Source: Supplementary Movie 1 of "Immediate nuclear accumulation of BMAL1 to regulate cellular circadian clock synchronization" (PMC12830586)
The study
The authors examine where the clock proteins BMAL1 and CLOCK are located in NIH-3T3 fibroblasts, with and without treatments that synchronize cellular clocks, such as dexamethasone or EGF, using immunostaining, live imaging, biochemistry and simulation.

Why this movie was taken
It is the unstimulated condition of the live-imaging experiment, to be compared with movies of cells given dexamethasone or EGF. The cells are BMAL1-knockout NIH-3T3 carrying a Bmal1-promoter-driven fusion of BMAL1 with the monomeric yellow fluorescent protein mVenus (linker A). The single greyscale panel is taken to be the mVenus-BMAL1 signal; brighter means more reporter. The line also carries the nuclear marker H2B-mKate2, imaged separately for tracking. Epifluorescence, 20x air objective, one image every 3 min; the printed clock runs from 0.0 to 177.0 min. No scale bar in the frames. Playback 15 frames per second.

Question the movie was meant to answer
How is the BMAL1 reporter distributed between nucleus and cytoplasm in individual cells without any added stimulus, and does this distribution change over about three hours?

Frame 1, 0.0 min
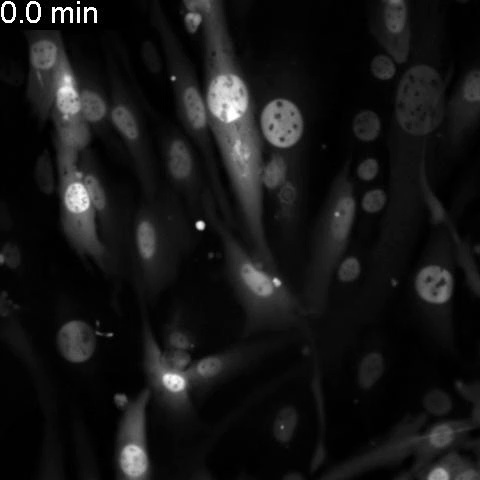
These fibroblasts carry a transcriptional clock. BMAL1 pairs with CLOCK in the nucleus and activates E-box genes, including Per and Cry, whose products return to repress the pair; REV-ERB and ROR proteins tune the Bmal1 promoter. From other work, BMAL1 shuttles between nucleus and cytoplasm and helps bring CLOCK into the nucleus, so its location limits how much can act on DNA. Here mVenus-BMAL1 replaces the missing endogenous protein, and the movie asks whether its partition drifts over three hours without a synchronizing cue.

At the start, BMAL1 is concentrated in the nucleus of nearly every cell with a clear signal. It fills the nucleoplasm but is depleted from rounded spots, probably nucleoli and perhaps some compact heterochromatin. Cells differ widely in reporter level, which could reflect clock phase, transgene expression or both; one frame cannot separate them. Partition also varies: some nuclei stand out against almost dark cytoplasm, while several brighter spindle-shaped cells hold obvious cytoplasmic BMAL1 along their length, though epifluorescence adds out-of-focus light from thick cells. One such cell has a granular patch beside its nucleus, possibly reporter or autofluorescence in Golgi or lysosomes. The unusually large nuclei are probably polyploid, common in NIH-3T3.

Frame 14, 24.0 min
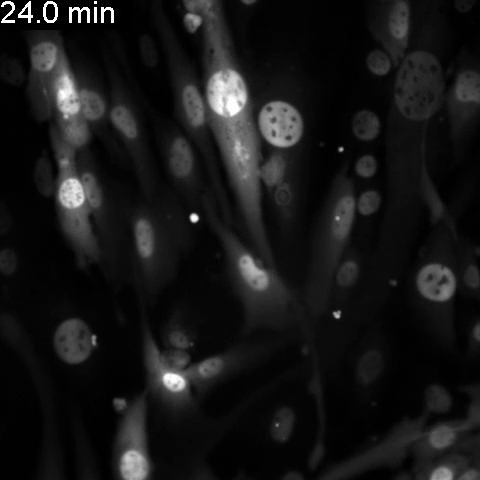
Two fibroblasts right of centre abruptly release BMAL1 from the nucleus within the first 9 minutes, while most cells hold their partition. In a small cell the nuclear signal falls by about 30% between 3 and 6 minutes, and a previously unseen spindle-shaped cytoplasm brightens around it. A dimmer cell below it does the same between 6 and 9 minutes. Opposite changes in the two compartments point to redistribution rather than focus or bleaching. A brief nuclear-envelope rupture probably fits this speed, though a burst of export cannot be excluded. By 24 minutes the small nucleus has regained about a third of the loss; the dimmer one has hardly begun. Their neighbours do not follow, which argues against a shared clock signal.

Elsewhere nuclei rich in reporter stay rich and the bright spindle cells keep their cytoplasmic pool, which suggests roughly balanced import and export, with binding to CLOCK and chromatin probably helping retention. The interval is only about 2% of a circadian cycle.

The cells are also moving: the very large nucleus shifts along its cell, and the nucleus of a central spindle cell becomes more indented, probably under cytoskeletal forces.

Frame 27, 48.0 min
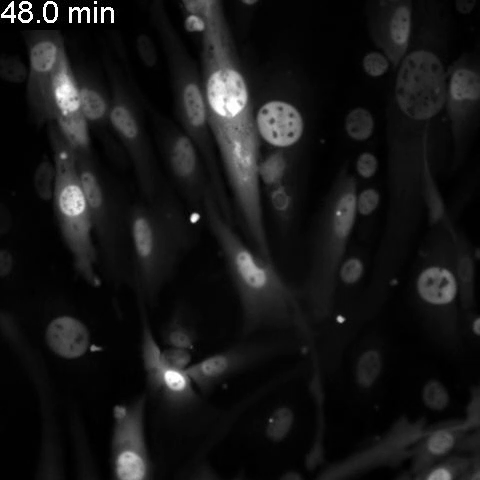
The two cells right of centre that had spilled BMAL1 now refill their nuclei. The small nucleus climbs back to about its starting level by 48 minutes as its cytoplasm dims again, and the dimmer cell below recovers by about 45 minutes. Half of the small cell's loss is restored roughly 25 minutes after it happened. Fast loss and slow return, with neither cell rounding up, fit an envelope rupture followed by repair and re-import; in lamin A/C-deficient fibroblasts, ruptured nuclei regain a reporter with half-times from about ten minutes to over an hour [PMC4962089]. A pulse of export could give the same sequence. Neighbours show no matching change.

Other cells hold their partition while they crawl. In a bright spindle cell near the left edge, the nucleus advances gradually along the cell axis while the lower end draws out into a longer, ragged process. Actomyosin and microtubule motors acting through nuclear-envelope linkers probably carry the nucleus, though this marker does not show them. That nucleus stays rich in BMAL1, so movement alone does not visibly unload it. The BMAL1-poor spots in the large round nucleus beside the brightest spindle cell stay recognizable, as expected if stable nucleoli or compact chromatin exclude the protein.

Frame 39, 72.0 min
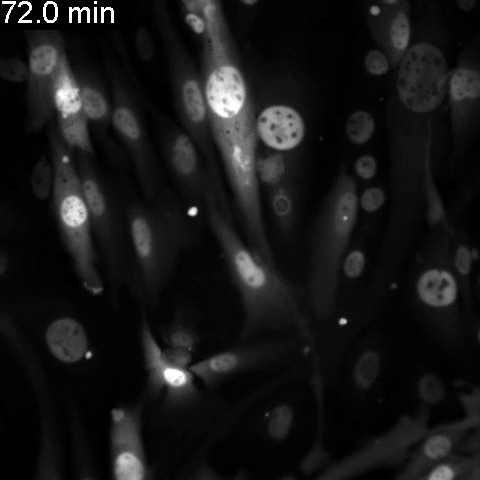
The broad spindle cell right of centre now loses about a fifth of its nuclear BMAL1 signal between 48 and 54 minutes and does not regain it by 72. Its cytoplasm, already bright, rises only slightly, so redistribution is likely but less certain than in the earlier cells. Between 66 and 72 minutes two dim nuclei lower on the right also drop by about a fifth to a quarter. One belongs to the cell that had just refilled, and a faint cytoplasmic veil returns around it; the other may be leakage or a height change. The losses are staggered, unlike a shared clock signal.

Most other cells keep their pattern. The left spindle cell carries its BMAL1-rich nucleus further along its axis, and its ragged lower process narrows to a compact, bright-edged tip, probably by contraction or membrane folding. Several neighbouring nuclei drift the same way, perhaps collectively; the very large nucleus on the right moves oppositely, ruling out simple stage drift.

Two bright puncta overlie nuclei. One moves across its nucleus and the other ends up outside, so they are probably vesicles or attached material rather than BMAL1 condensates on chromatin.

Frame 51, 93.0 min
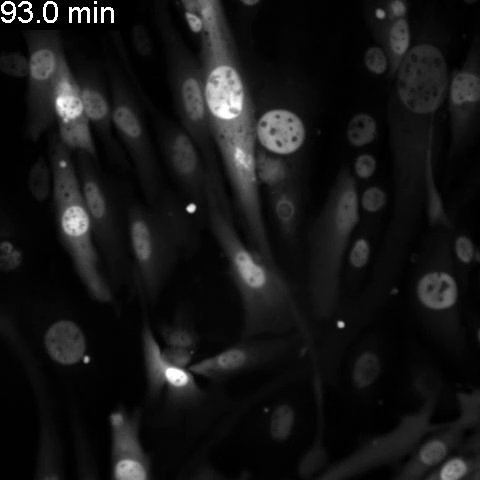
The cells show no common shift of BMAL1 between nucleus and cytoplasm at 93 minutes, but recent losers differ in recovery. The broad spindle cell right of centre stays at its lower nuclear level, while the dim cell that had lost BMAL1 a second time slowly brightens its nucleus again. The other dim nucleus, further right, becomes blurred, more plausibly by a height change.

The cells keep remodelling. The left spindle cell replaces its compact, bright-edged tip with a broader, longer process, as its BMAL1-rich nucleus moves the same way. The bright edge persists for most of the interval, then disappears late, so the tip had probably folded or stalled before protruding again, perhaps through new adhesions and actin assembly that this reporter cannot show.

Below the centre, a tapered cell keeps its pointed end in place while its nucleus slides away from it, as expected if the nucleus moves relative to an anchored tail. It remains brighter than its cytoplasm.

The small punctum over the broad spindle cell's nucleus is gone, further evidence against a stable chromatin focus. At the upper right, a rounded reporter-bearing body comes down toward an elongated nucleus; a lobed, possibly micronucleated or dying nucleus shows at the left edge.

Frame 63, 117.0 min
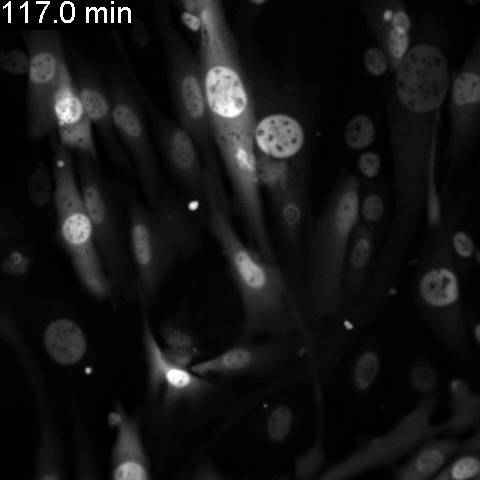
The small cell right of centre spills its nuclear BMAL1 a second time. After staying bright for most of the interval, its nucleus loses about 35% of its signal between 111 and 114 minutes, while a spindle-shaped cytoplasm brightens around it. The same nucleus lost and regained BMAL1 in the first 48 minutes, so this cell seems prone to the event. Repeated rupture at a weak site in the envelope would fit: in wild-type mouse embryonic fibroblasts, one nuclear bleb can rupture several times [PMC13761373]. No bleb is resolved here, and a repeated export burst remains possible. Mitotic entry is unlikely, since the first episode ended in refilling without division. Most other cells hold their balance.

At the upper right, a rounded reporter-bearing body touches the elongated nucleus by about 108 minutes and begins to indent its upper end. It could be a neighbouring cell, a dying cell's remnant or a body above the nucleus.

The left spindle cell carries its nucleus further down its axis, but the leading process no longer extends and shortens slightly, so nuclear advance and protrusion are not locked together. The tapered cell's nucleus likewise keeps moving away from its nearly fixed tip.

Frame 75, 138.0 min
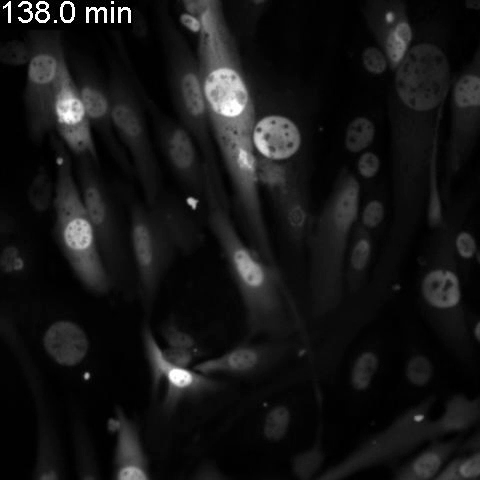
Three more nuclear losses of BMAL1 occur, each in a different cell at a different moment. Among the dim cells left of the brightest spindle cell, one nucleus loses about a quarter of its signal between 123 and 126 minutes as the elongated cytoplasm around it brightens. Below it, an elongated nucleus drops about 15% between 132 and 138 minutes with only a slight cytoplasmic rise. The broad spindle cell right of centre, which had partly recovered, loses about a fifth again between 135 and 138 minutes as its cytoplasm brightens slightly.

None of these cells rounds up and all the nuclei stay outlined, so mitotic entry is unlikely. Local nuclear-envelope rupture fits the speed best; a burst of export is possible, and the H2B channel or a second nuclear reporter could help distinguish them. The small cell right of centre begins to refill its nucleus.

At the upper right, the rounded body presses deeper into the elongated nucleus, which bends around it with a bright edge at the contact. Overlap can brighten that edge, but the changed nuclear outline suggests real indentation.

The left spindle cell's nucleus still advances as its leading process shortens slightly.

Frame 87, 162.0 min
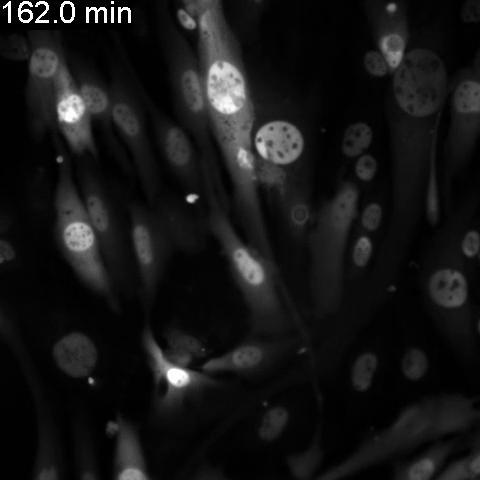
The small cell right of centre restores BMAL1 to its nucleus for the second time. Its nucleus brightens gradually to nearly its earlier level over these 24 minutes while the spindle-shaped cytoplasm around it fades; half the loss is regained about 30 minutes after it happened, much as in the first episode. Loss within minutes and slower refilling, twice, fit rupture, repair and re-import, although repeated pulses of export could give the same sequence. The elongated nucleus left of centre also recovers most of its smaller loss. The dim cell above it recovers only a little, and the broad spindle cell right of centre does not: its nucleus stays low while its cytoplasm brightens slightly.

At the upper right, the elongated nucleus wraps around the rounded body as a bright crescent by about 156 minutes. From other work, a crescent-shaped host nucleus marks one cell inside another [PMC10907354]; engulfment is probable here, but a body lying over the nucleus could look similar.

The left spindle cell extends a thin tip beyond its earlier end while its nucleus barely advances and dims slightly. The brightest nucleus narrows without obvious leakage, so deformation alone need not empty a nucleus.

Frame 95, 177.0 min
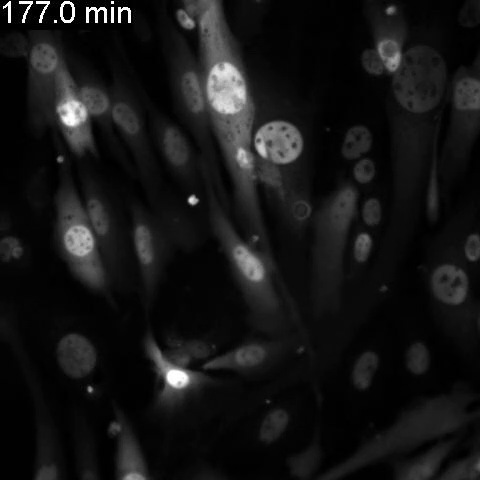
A fibroblast at the lower right edge now appears to lose BMAL1 from its nucleus. The nucleus stays bright to 168 minutes, falls by about a quarter by 171 and stays so, while the elongated cytoplasm stands out more clearly. A drop within one three-minute step again fits a nuclear-envelope rupture better than gradual export, although the cell lies at the edge of the field. Of the earlier cells, the elongated nucleus left of centre has regained its level and the small cell right of centre remains refilled, while the broad spindle cell keeps its weak nuclear contrast.

The rounded body at the upper right remains cupped by the crescent-shaped nucleus, so the indentation has lasted rather than passed.

Elsewhere the cells keep their partition as they move: the left spindle cell's nucleus edges forward as its leading process thins, and the tapered cell's nucleus slides a little further from its fixed tip. The large dim nucleus at lower left narrows without visible leakage.

Over three unstimulated hours, then, this movie shows no synchronized BMAL1 redistribution, but abrupt losses staggered among at least six cells, several of which refill. Subtle drift would require nucleus-to-cytoplasm ratios from many tracked cells.

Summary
BMAL1 works with CLOCK in the nucleus to activate E-box genes. Its location reflects import, export, retention and turnover, though a steady distribution cannot reveal individual rates. At 0 min most reporter-positive fibroblasts concentrate BMAL1 in the nucleus, excluding it from probable nucleoli or compact chromatin, while some spindle cells also hold a cytoplasmic pool. Most keep their own pattern to 177 min while crawling and moving their nuclei.

Exceptions are abrupt and staggered, in at least six cells. A small cell right of centre loses about a third of its nuclear signal twice, at 3–6 and 111–114 min, and refills over roughly 40 minutes each time. A dim cell below it loses BMAL1 at 6–9 min, refills, and drops again near 70. The broad spindle cell right of centre steps down at 48–54 and 135–138 min, partly recovering between. A cell left of the brightest one drops at 123–126, the elongated nucleus below it at 132–138, and a lower-right nucleus at 168–171. Where the cytoplasm is dim, it brightens as the nucleus dims.

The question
Without added stimulus, BMAL1 is mainly nuclear in most visible cells, with a substantial cytoplasmic pool in some. The population shows no synchronized shift over three hours: frames at 0, 48, 93, 138 and 177 min show most cells retaining their initial type of partition. In 12 nuclei followed for most of the movie, a rough ratio of nucleus to surroundings ended at a median of 0.87 of its start, with wide spread, so a small downward drift cannot be excluded. Individual cells do redistribute BMAL1, within minutes outward and over tens of minutes back.

The movie therefore answers partly. Bleaching, thickness, focus and out-of-focus light limit that ratio, and proper ratios need many tracked cells with the H2B marker. Alone it cannot show how dexamethasone or EGF differs, nor cover a full circadian cycle. Similar abrupt losses also occur in the paper's dexamethasone movie, so they are not peculiar to unstimulated cells.

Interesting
First, the abrupt nuclear losses could be nuclear-envelope ruptures followed by repair. Wild-type mouse embryonic fibroblasts can rupture repeatedly at one nuclear bleb [PMC13761373], and recovery half-times in lamin A/C-deficient cells span about ten minutes to over an hour [PMC4962089]. I am fairly sure of redistribution, less sure of rupture. An NLS-tagged second protein and a cGAS or BAF rupture marker would distinguish leakage from BMAL1-specific export. Such events would add scatter to single-cell ratios unrelated to clock signalling.

Second, the brightest spindle cell gathers its extended granular patch into a compact spot by 93 min, and small dark holes become more obvious in its cytoplasm from about an hour onward. The patch could be lysosomes or Golgi, and the holes vacuoles or lipid droplets, perhaps reflecting stress from high expression. The compaction is fairly clear; its identity is uncertain. Organelle and lipid dyes, plus reporter-free controls for autofluorescence, would test this.

Third, a rounded reporter-bearing body comes down onto the elongated upper-right nucleus, touches it by about 108 min, indents it, and is cupped by a bright nuclear crescent from about 156 min to the end. This resembles a cell-in-cell structure, in which the host nucleus becomes crescent-shaped [PMC10907354]; uptake of a dying cell's remnant is another possibility. I am confident of the indentation, less so of engulfment. Confocal stacks with H2B, membrane and caspase markers would decide.

